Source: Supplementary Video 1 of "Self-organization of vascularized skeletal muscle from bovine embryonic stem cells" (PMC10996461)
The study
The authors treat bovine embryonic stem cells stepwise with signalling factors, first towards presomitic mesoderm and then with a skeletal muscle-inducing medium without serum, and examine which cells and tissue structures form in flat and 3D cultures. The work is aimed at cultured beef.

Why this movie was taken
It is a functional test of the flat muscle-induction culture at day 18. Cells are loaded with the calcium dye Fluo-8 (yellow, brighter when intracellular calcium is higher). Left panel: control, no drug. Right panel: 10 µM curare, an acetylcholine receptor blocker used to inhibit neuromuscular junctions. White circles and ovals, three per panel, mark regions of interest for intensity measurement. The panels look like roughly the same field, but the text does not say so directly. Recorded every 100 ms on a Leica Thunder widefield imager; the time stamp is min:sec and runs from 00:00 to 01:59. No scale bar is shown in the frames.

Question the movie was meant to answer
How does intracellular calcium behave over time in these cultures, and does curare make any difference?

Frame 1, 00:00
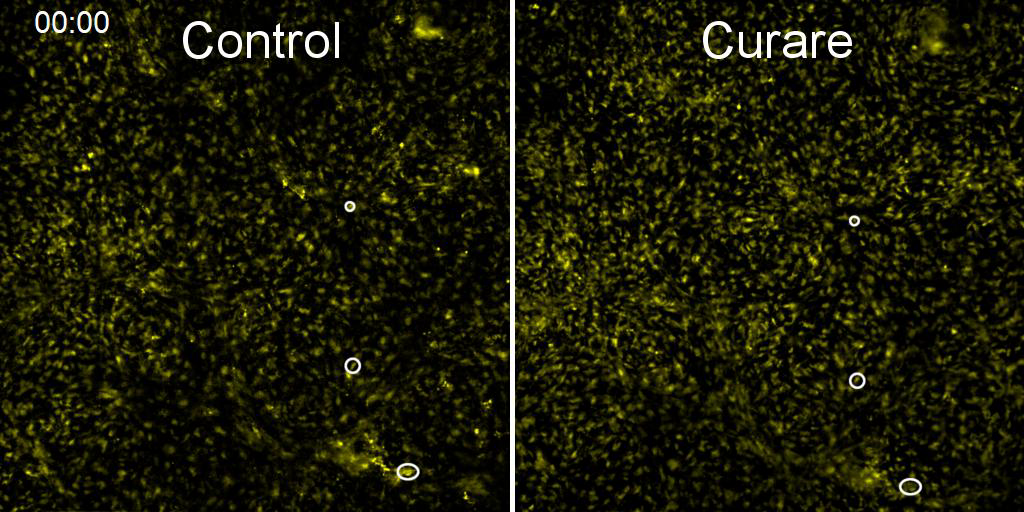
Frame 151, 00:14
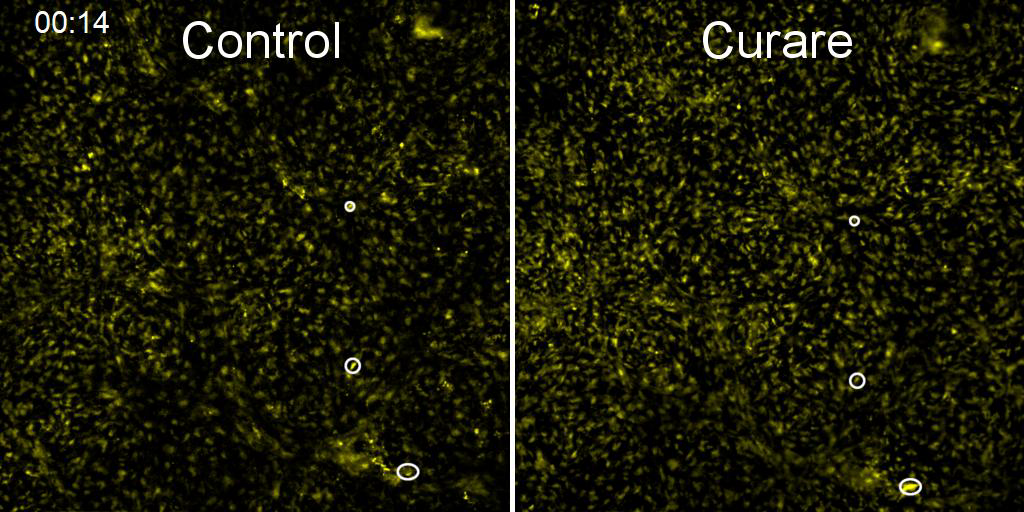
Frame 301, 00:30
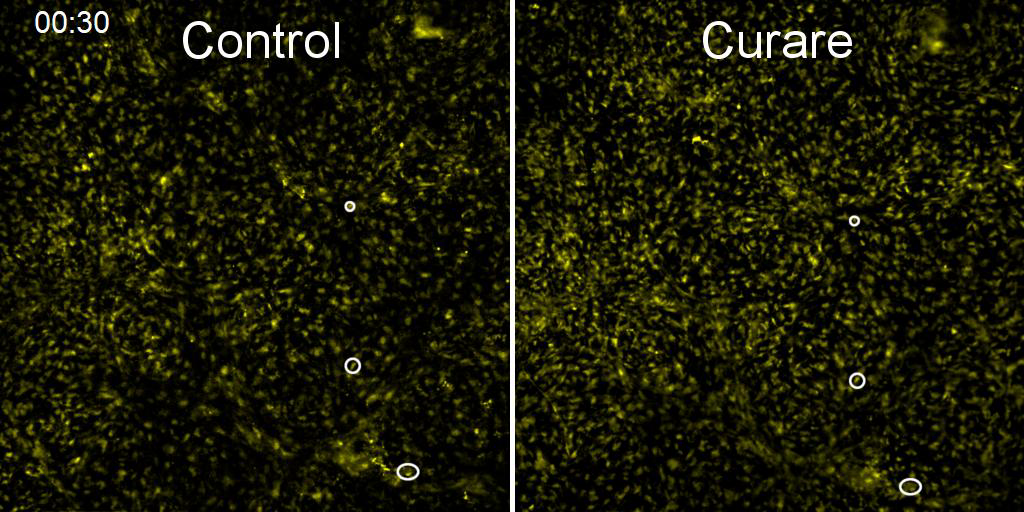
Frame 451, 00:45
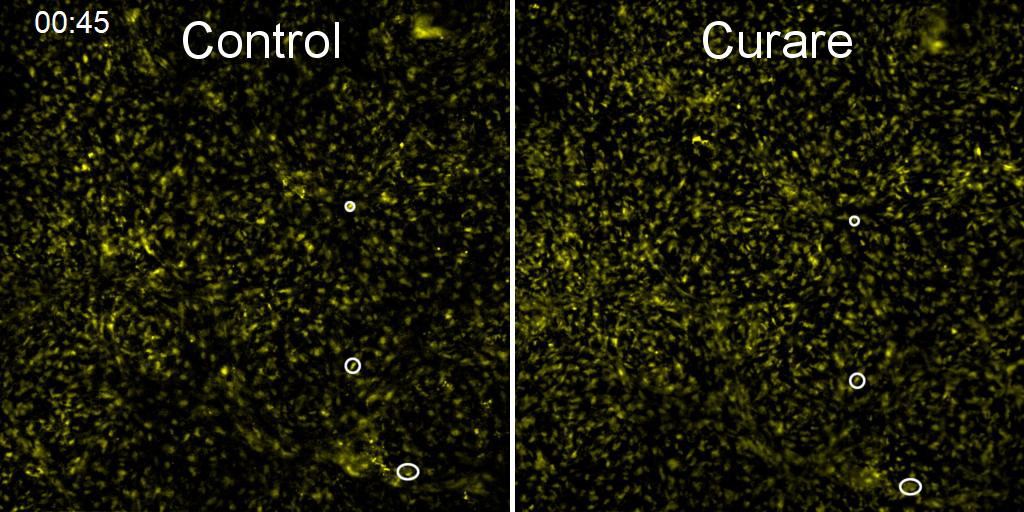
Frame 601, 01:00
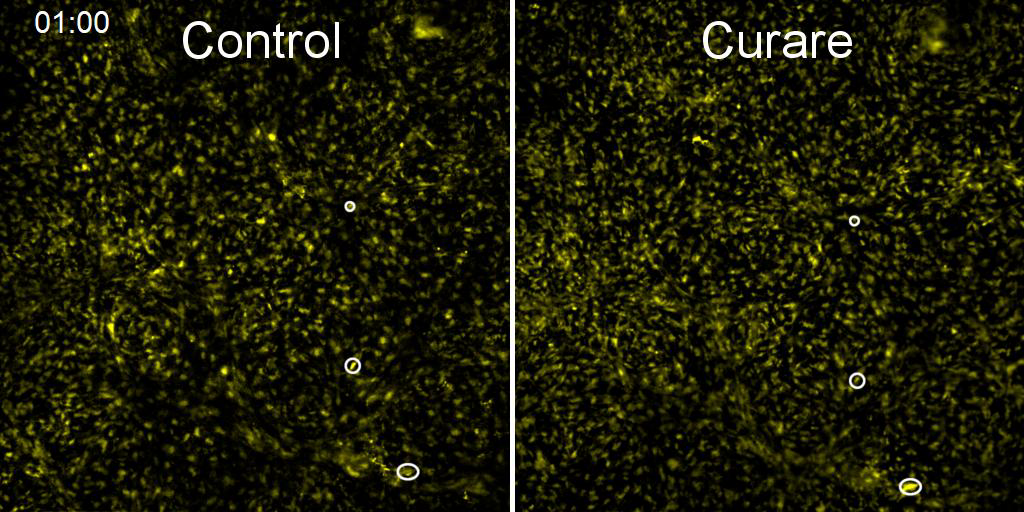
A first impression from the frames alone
A co-firing group in the control appears uncoupled under curare. Seen, from the earlier notes: in the control, two distant spots and fine processes light with the lowest marked cell's flares throughout. Under curare the marked cell still fires, but the spots do not follow, and a cell at one matching position fires at its own times (01:15, 01:23, 01:26). Inference: one branched cell or electrical coupling explains the control, but neither predicts loss with a nicotinic blocker, whereas a cholinergic contact does. Loss of coupling is a more specific readout than a lower event count. The alignment and the position at the field's edge limit confidence.

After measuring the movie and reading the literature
Two cells that flash together separate under curare
In one field of a beef-muscle culture, two cells about 0.1 mm apart flashed with calcium almost in step, but when the field was filmed again in curare each flashed only at its own times; whether curare or the time between films caused this was not tested.

Whether curare caused the change is untested. What is seen is one pair of cells, in one field, that fired together in the first panel and apart in the second.

In the control, the lowest marked cell (M) fires about twenty calcium bursts in two minutes. A small spindle, B, and a spot beside the clump, A, fire with it. From the Fig. 2a scale bar I estimate they lie 90-105 µm away. Both respond in 19 of 19 control events, with correlations of 0.93 and 0.95 against a shuffled level near 0.2.

The panels show the same field, shifted by about 503 and 15 pixels. In curare, M fires in fewer episodes, 10 against 20, but at full size. Neither B nor A responds in 13 of 13 M events. B instead fires alone four times, at 61, 76, 83 and 86 s, with the same shape as before.

M and B are not pieces of one cell. Even in the control, B ends early at 79 s and starts about 0.8 s before M at 108 s. A is weaker evidence: it may belong to M, its local match is poorer, and it shows no events in curare. The claim therefore rests on M and B.

Some results limit the reading. A fibre-like element stays co-active in both recordings, which shows the method can see co-activity. Sites near the right edge are also co-active in curare; I did not establish whether they are one cell or several. B tends to fire before M, by less than the sampling step, which does not fit M simply driving B. Four lone B events are too few for their timing alone to prove independence.

Nicotinic block, acting on a direct contact or on a shared cholinergic input, is the likeliest single cause, at about even odds. The published version says curare was applied after the control recording and left for 30 minutes, and no washout appears in the passages I read. Time and drug cannot be separated here. Cell types are unknown.

The paper plots M in both conditions and counts peaks, but does not plot A or B, and I found no mention of synchrony. The nearest known result is a nerve-muscle culture in which tubocurarine turned synchronised contractions into irregular spasms. What is left as new is a matched pair followed by calcium imaging in a bovine culture. The test needed is a drug-free second recording, then curare, then washout, and staining of these same cells.

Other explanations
Estimates overlap and do not sum to one.

1. Time, handling or dye load, not curare (about 0.35). For: fixed order and no washout described in the passages read. Against: M keeps full amplitude and processes; coupling held in all four control quarters, though two minutes cannot exclude slow change.

2. One branched cell. M-B under 0.05: timing mismatches at 79 and 108 s, and B fires alone in curare. M-A about 0.4: zero lag, r 0.95, M's left process points at A; against it, A's own slow rise, which could be an overlapping cell. A's silence in curare may be a focus or position change.

3. Gap junctions (about 0.1). Fit near-zero lag; nicotinic block does not predict their loss.

4. Wrong cell at B (about 0.05). B is cut by the lower edge in curare, but shape, orientation and registered position agree.

5. Off-target curare action on SK, GABA-A or 5-HT3 channels (established pharmacology; about 0.1). No second antagonist.

6. Scatter, saturation or display bleed: rejected; M's light does not appear at A or B in curare.

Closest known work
All opened as keyword passages, not in full.

PMC7599749 (opened), nearest: rat spinal explant with human myotubes. Tubocurarine stops contraction, then activity returns as low-frequency irregular spasms instead of synchronised contractions. Same: synchrony lost, activity left. Differs: contraction, not calcium in matched single cells. What is left as new: one calcium-imaged pair in a bovine culture, with both members followed in both recordings.

PMC10730704 (opened): human culture, Fluo-8, 10 µM curare silences muscle but not neurons. Differs: silencing, not uncoupling of cells that both still fire.

PMC6516829 (opened): d-tubocurarine reduces glutamate-evoked muscle calcium responses.

PMC8346474 (opened): curare and botulinum toxin inhibit spontaneous contraction.

PMC5851534 (opened): motor neuron to motor neuron transmission purely glutamatergic at P7-P25; cites a neonatal cholinergic component.

PMC13538390 (opened): same study, published; no coupling analysis in the passages read.

PMC7712960, PMC7851432, PMC4672046 (opened): no matching result found.

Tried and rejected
Scatter from M: rejected.
One cell for M and B: rejected.
Misregistration: rejected for M and B, open for A.
First whole-field detector missed A and B, so its lack of pairs was discarded; the reworked one finds them.
B's lead as proof of direction: not accepted (below sampling step, different calcium waveform).
Curare removes all co-activity: rejected.
Zero overlap in curare as proof: rejected, chance expects 0.4.
My earlier statement that A never departs from M: withdrawn; A has a slow rise of its own and 4 of 25 onsets unmatched.

